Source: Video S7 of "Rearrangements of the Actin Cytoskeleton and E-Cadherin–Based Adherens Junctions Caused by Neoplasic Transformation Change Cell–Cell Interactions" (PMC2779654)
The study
The authors compare a nontransformed rat liver epithelial line, IAR-2, with lines derived from it by neoplastic transformation. They examine the actin cytoskeleton, the E-cadherin-based adherens junctions between cells, and how cells behave when they meet, using staining, inhibitors and live imaging.

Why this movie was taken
It follows junctional E-cadherin in living transformed cells, alongside a matching movie of IAR-2 cells. The cells are IAR-6-1, transformed with the carcinogen dimethylnitrosamine and stably expressing GFP-E-cadherin; no drug is mentioned. Two panels show the same field: left, fluorescence (bright signal is GFP-E-cadherin, the adhesion protein of adherens junctions); right, a transmitted-light view, most likely the differential interference contrast (DIC) described in the text, showing cell outlines. The panels themselves carry no channel labels. Images were taken every 10 min for 320 min, with a clock printed at upper right. No scale bar is visible in the frames.

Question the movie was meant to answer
How is E-cadherin distributed where these cells touch, and what happens over time to the junctions and to the cells' contacts with their neighbours?

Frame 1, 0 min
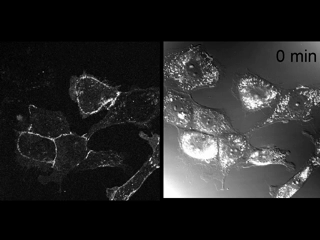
These rat liver epithelial cells adhere through E-cadherin, whose extracellular domains bind those of E-cadherin on the neighbouring cell while its tail links through β- and α-catenin to actin. In nontransformed epithelia, a circumferential actin bundle usually runs alongside such junctions and helps keep them stable, while free edges carry no mature junctions. IAR-6-1 cells are transformed yet still make junctions from the GFP-E-cadherin they express, so the movie asks whether those junctions hold the cells together or keep being remodelled and lost as cells move.

At the start, the cells form a loose, incomplete island rather than a closed sheet. Within the cluster, E-cadherin is concentrated in nearly continuous lines where cells abut, so adhesion is established there. Between the upper cell and its right-hand neighbour, the contact is thicker and jagged, with short spikes, perhaps because actin pulls on it at an angle. E-cadherin also outlines parts of two compact cells that face no obvious neighbour, with faint lamellae extending beyond; this could be unpaired surface cadherin or overlap with thin lamellae. Elongated cells carry scattered puncta, and a thin process bridges toward the cluster, suggesting motile cells with limited contacts. Some cells show almost no GFP, so their junctions may go unseen. One frame cannot show stability.

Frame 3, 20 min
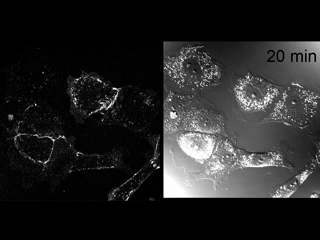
The cells are remodelling their adhesions unevenly, keeping some while losing others within minutes. The upper right-hand cell has pulled in the thin process that reached the cluster. That bridge is gone by 10 min, along with the bright E-cadherin spot at its tip, so the small contact probably failed under retraction tension.

The same cell keeps its broad contact with its upper neighbour, where E-cadherin now forms a curved band with irregular folds and puncta beside it. The neighbour has flattened and extended lamellae, and E-cadherin along its free side has broken from a line into dots by 20 min. Without a partner cell, cadherin there may be clustering or being internalised, though a focus change could contribute.

In the cluster, the compact cell's borders persist, but the junction between its two neighbours has become shorter and jagged as they shift. The elongated cell stretches outward yet stays attached, with E-cadherin at that contact mostly reduced to spots.

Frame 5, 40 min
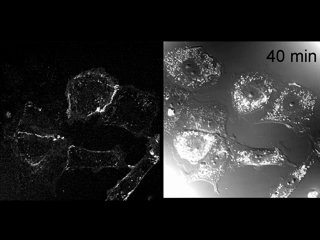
The cells keep some junctions while dismantling others and building new ones. In the cluster, the compact cell keeps a nearly straight E-cadherin line with its upper neighbour, but its border with the right-hand neighbour fades by 30 min and is barely detectable at 40. The groove between those two cells also disappears in transmitted light as the compact cell spreads, so overlap or a focus shift may add to real junction disassembly. Bright dots remain where the surviving line ends, probably cadherin clustered under tension.

The elongated cell gains contacts: E-cadherin now lines its boundary with the cluster, and its tip meets the diagonal cell, with a spot at 30 min that is brighter by 40, consistent with a nascent adhesion.

In the upper pair, the folded contact has resolved into one band, with cadherin gathered near its lower end. A line has also returned along the upper cell's free side, so the earlier break into dots was reversible, which weakens internalisation as its explanation.

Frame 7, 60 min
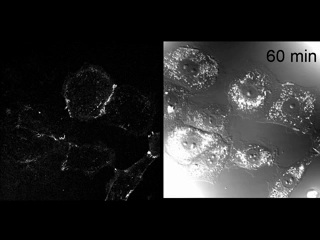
The cells are remodelling junctions while their bodies change shape, and the young distal contact proves short-lived. The elongated cell loses its cadherin spot against the diagonal cell by 50 min, then draws that end in and becomes much shorter by 60. The adhesion probably had too little cadherin coupled to actin to resist retraction. The diagonal cell meanwhile spreads a lamella into the vacated space, and by 60 it touches the shortened cell again, with a small cadherin spot where they meet. The elongated cell's older contact with the cluster survives, with E-cadherin gathering at the lower end.

In the cluster, the compact cell flattens outward while its right-hand neighbour retracts its tail. The compact cell stays joined to its upper neighbour, but their E-cadherin line breaks into short, jagged pieces. The upper pair's band also becomes shorter and more broken, without the cells separating. Uneven actomyosin pulling across these contacts could explain this, though the myosin is unseen. GFP dims across the field, so bleaching or focus may exaggerate loss, but not the changed pattern.

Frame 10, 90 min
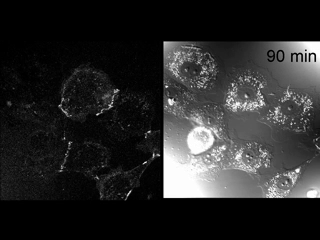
The compact cell has abandoned its spread shape and rounded up, mostly between 70 and 80 min, drawing in its margin over spiky retraction fibres and becoming a smooth, refractile sphere by 90. Its nucleus and nucleoli, clear at 70, can no longer be made out. This suggests entry into mitosis, when cortical actomyosin and pressure usually round a cell, though chromosomes are unseen and death or detachment remains possible. Its E-cadherin line with the upper neighbour is faint and dotted at 70 and gone by 80, although the cells still touch. The elongated cell's border also dims at 60–70, so a focus shift may share in the early fading; by 80 that border is bright again while the rounding cell's line is absent, so its loss is local, unless rounding lifts the membrane out of focus.

Meanwhile, the elongated cell's junction with the cluster becomes a longer, straighter row, and by 90 a cadherin spot marks renewed contact with the diagonal cell's lamella, which had come apart at 70. The upper pair's band splays into short spikes at 80 but persists. The upper cell also spreads toward the cluster, keeping E-cadherin along its formerly free side, where the cells now seem to meet.

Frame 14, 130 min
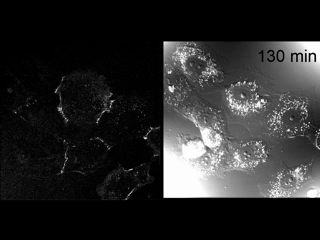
The rounded cell divides, which settles its rounding as mitosis rather than death. It elongates by 110 min and is two bodies by 120, consistent with anaphase followed by furrowing by an actomyosin ring; a thin bridge could still join them. One daughter remains against the upper neighbour, and by 130 the other has an irregular, fringed margin, probably beginning to respread. No clear E-cadherin line marks the daughters, so recovery of the parent's lost junction is not yet evident.

Beside the division, the elongated cell's junction with the cluster persists, though thinner. Arcs of E-cadherin also appear along that cell's upper outer edge and lower margin, the former perhaps where it meets a thin lamella. The upper cell's line toward the cluster lengthens, while its opposite contact becomes spiky, as if pulled perpendicular to the membrane. By contrast, the diagonal cell parts again from the elongated cell by 110, losing the cadherin spot still present at 100, and withdraws its tail between 100 and 120, losing the cadherin-rich tip contact. Junction building and breakage continue together.

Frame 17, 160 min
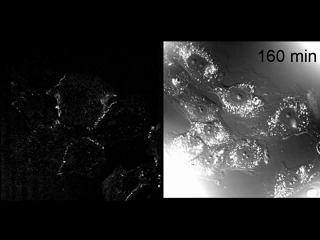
The two daughter cells are leaving mitosis and respreading, rebuilding their attachment to the substrate before any clear cadherin junction. They flatten progressively from 140 min, and by 160 the upper daughter shows nucleoli again, so its nucleus has probably re-formed. Sharp boundaries now separate the daughters from each other and the upper one from its neighbour, yet these borders carry at most scattered E-cadherin puncta. Contact alone has not restored the parent's junction, although low GFP expression or focus could hide one.

The upper cell is gaining adhesion. It extends a pointed process toward the upper-left cells, nearly closing the gap between them, while its E-cadherin line lengthens and bends around the advancing corner. Its opposite, spiky contact becomes a longer, straighter row by 150 min, perhaps as tension is redistributed along the border.

The elongated cell instead weakens its junctions: its cluster border breaks into dots and its lower cadherin arc disappears, without visible separation.

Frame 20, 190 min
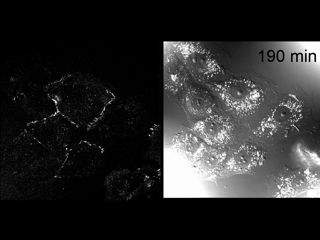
The daughter cells are re-forming E-cadherin junctions about an hour after division, so the parent's loss of adhesion was temporary. From 170 min, E-cadherin collects along the upper daughter's boundary with its upper neighbour, and by 190 it forms a nearly continuous line; a shorter, dotted segment marks the border between the daughters. The focal plane shifts at 170–180, when dark nuclei show in several cells, so these lines may look as if they appeared too suddenly. By 190 focus is close to that at 160, yet both lines remain well above their 160-min signal, which favours real assembly, probably by lateral cadherin clustering and coupling to actin as the flattened cells press together.

The upper cell is also joining the cluster. Its left border extends into a new line on its lower side, making a three-way vertex with the upper neighbour and, probably, the upper daughter. By 180 its contact with the right neighbour is longer, though its lower end becomes spiky again by 190, consistent with continued pulling.

The elongated cell's cluster border brightens at 170–180 and thins again at 190. This follows the focus change, so it is not good evidence of recovery. The diagonal cell loses its curved cadherin line by 170.

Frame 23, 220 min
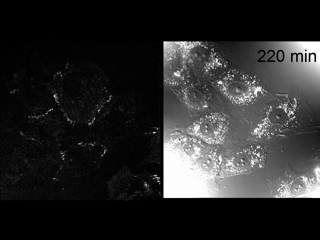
The cells are reopening part of the newly joined three-way contact without coming apart as a group. The vertex linking the upper cell, its upper neighbour and, probably, the upper daughter holds until 210 min. By 220 the E-cadherin line between daughter and neighbour is shorter and ends before reaching the upper cell. That cell's kinked left border has become a straighter, spiky row, and its upper stretch has scattered into puncta. Uneven actomyosin tension probably pulls the vertex apart, since junctions meeting there are loaded from several directions. General dimming may exaggerate the loss, but not the rearrangement.

The upper cell's right-hand contact also thins and fragments, with spikes at its lower end, though the partners stay together. The daughters keep a sharp mutual boundary throughout. The cadherin line near it fades at 200, returns longer at 210 and is shorter again at 220, but these changes follow small focus shifts, so they need not mean that the junction itself is being lost and rebuilt. The elongated cell keeps its upper arc of cadherin, while its cluster border remains broken and spiky.

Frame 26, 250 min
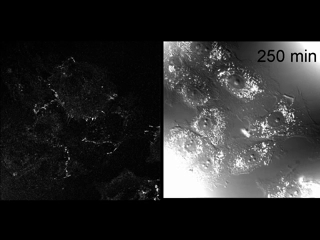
The cells are exchanging old adhesions for new ones within half an hour while the group stays together. The reopened three-way contact is still apart at 240 but re-forms: E-cadherin between the upper daughter and its upper neighbour reconnects by 250 min with the upper cell's left border. Below that vertex, however, the same border fades. The upper cell's right-hand contact breaks in two by 240, leaving a top cluster and short spikes beneath the cell, while the right neighbour's edge folds or ruffles upright beside it. Local tension and actin reorganisation probably contribute.

The elongated cell's cluster border becomes a longer E-cadherin row. Its upper arc straightens beside a groove facing the right neighbour, supporting a true cell–cell contact there. A thin, straight process also runs from it toward the lower-right cell at 230–240, but this is gone by 250, without an obvious cadherin cluster at its tip.

The daughters lose most signal along their shared border although the boundary remains, with focus perhaps contributing. The lower daughter gains adhesion elsewhere: by 240 an oblique E-cadherin line lies along its far side, probably at its border with the cluster's right-hand neighbour, where its parent had lost a junction.

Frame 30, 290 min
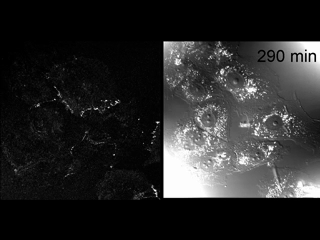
The cells are rebuilding junctions around the upper cell while others loosen. Its broken right-hand contact first returns as scattered E-cadherin puncta, then becomes a jagged row spanning the border by 280–290 min. Its left border also fills in below the three-way contact, so cadherin now lines much of its lower side. The gradual linking of puncta suggests clustering of cadherin still at the membrane, perhaps with actin recoupling; the jagged shape suggests pulling continues.

The elongated cell's upper arc extends around its corner by 270–280, then thins to dots. Its cluster border holds until 280 but breaks apart by 290, though the bodies stay pressed together. A straight process or upright fold stands on the lower-right cell from 260, reaching toward the elongated cell; its far end swings close to that cell's corner by 280 and stays near it at 290, outlasting the earlier process. A cadherin spot lies near that end at 290, perhaps a small adhesion.

The daughters remain apposed with only puncta between them, but the lower daughter keeps the oblique E-cadherin line on its far side through 290, so it is not without junctions.

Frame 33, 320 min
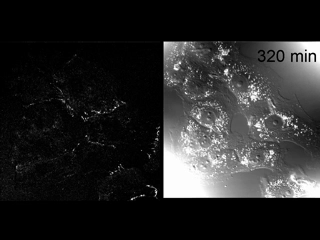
The cells end the movie still remodelling junctions, keeping the group together without sealing it into a sheet. A smooth, probably cell-free space persists among the upper daughter, the right neighbour and the elongated cell. The right neighbour's bright upright fold, which projected over this space at 290 min, lies along its edge at 300 and has shrunk by 320, while the edge itself hardly moves. No E-cadherin line rims most of the space, as expected without a partner membrane.

The upper cell consolidates its junctions. Its right-hand contact links into a longer row that almost reaches the left border, and the three-way contact holds, suggesting clustering has temporarily outpaced disruption. The daughter–upper neighbour line also extends, and the lower daughter's oblique line now reaches toward the elongated cell.

The straight process beside the elongated cell fades at 300 and is gone by 310, and that cell keeps a concave, probably tensed lower edge. The nearby cadherin spot becomes a short row on the lower-right cell's margin, so it probably belonged to that cell. The cluster border remains dotted, while the upper arc becomes a straighter line. Over 320 min, individual junctions often proved short-lived, yet cells in the main group rarely separated completely.

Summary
These transformed cells adhere through E-cadherin, whose tail links through catenins to actin. A junction probably lasts only while cadherin clustering outpaces the pull of moving neighbours, likely generated by actomyosin, which is not labelled here. At 0 min, E-cadherin forms nearly continuous lines within a loose island. By 60 min, many lines have thinned or broken into dots and short, jagged pieces, and two slender contacts have failed as cells retracted (by 10 and 50 min); the second pair touches again at 60 and 90–100 and parts each time. The compact cell loses its cadherin lines, rounds up by 90 min and divides by 120. Its daughters respread by 160 and form junctions at 170–190. The line between them later weakens, but the lower daughter gains another by 240 that lasts to the end. Meanwhile, the upper cell spreads toward the cluster and joins it at a three-way contact, which opens by 220 min, re-forms by 250 and holds at 320. Its right-hand contact breaks by 240 and is rebuilt by 280–290. The group ends more interconnected, but keeps a cell-free gap.

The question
The movie answers this clearly for these few cells, but only partly for cause. E-cadherin concentrates at cell borders, first as near-continuous lines (0 min), then often as dots, short segments and spiky rows (60, 160, 220 min). Individual junctions thin, break and re-form within tens of minutes; the frames at 220, 250 and 320 min show this best at the three-way contact. Most neighbours stay together meanwhile, while narrow contacts can be lost outright. Bleaching and focus shifts account for some brightening and fading, notably along the elongated cell's border at 170–190 and between the daughters at 200–220. They do not explain changes of pattern such as the opened vertex. In the matching IAR-2 movie the signal also dims, but the main cadherin lines stay in place for 170 min as their cells remain joined. Actin is unlabelled here; other work describes dynamic radial junctions on thin actin bundles in IAR-6-1 cells (PMC4514802), which fits the spiky rows.

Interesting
1. Junction loss around mitosis. The dividing cell's line with its upper neighbour fades at 60–70 min, is gone by 80 as it rounds, and its daughters show clear lines only at 170–190. Some cultured mammalian epithelia retain adherens junctions through mitosis, but the fly wing epithelium downregulates E-cadherin on rounding and re-forms junctions afterwards (PMC7132200), so this need not reflect transformation. Confidence is low: one division, and focus changed. Test with z-stacks of many divisions in IAR-2 and IAR-6-1 cells, with a chromosome marker.

2. Cadherin at apparently free edges. The upper cell carries E-cadherin facing no obvious neighbour at 0 min; this line breaks by 20, returns by 40 and later lies where it meets the cluster. It could be unpaired clusters primed for adhesion, or contact with an unseen thin lamella. Confidence is moderate for the pattern, low for its meaning. Test with a membrane label and adhesion-blocking antibody.

3. Cohesion despite unstable junctions. The upper cell joins the cluster while its junctions keep breaking. Asynchronous turnover, or other adhesions, might hold the group. Confidence is moderate. Test with calcium chelation, E-cadherin knockdown and myosin inhibition.

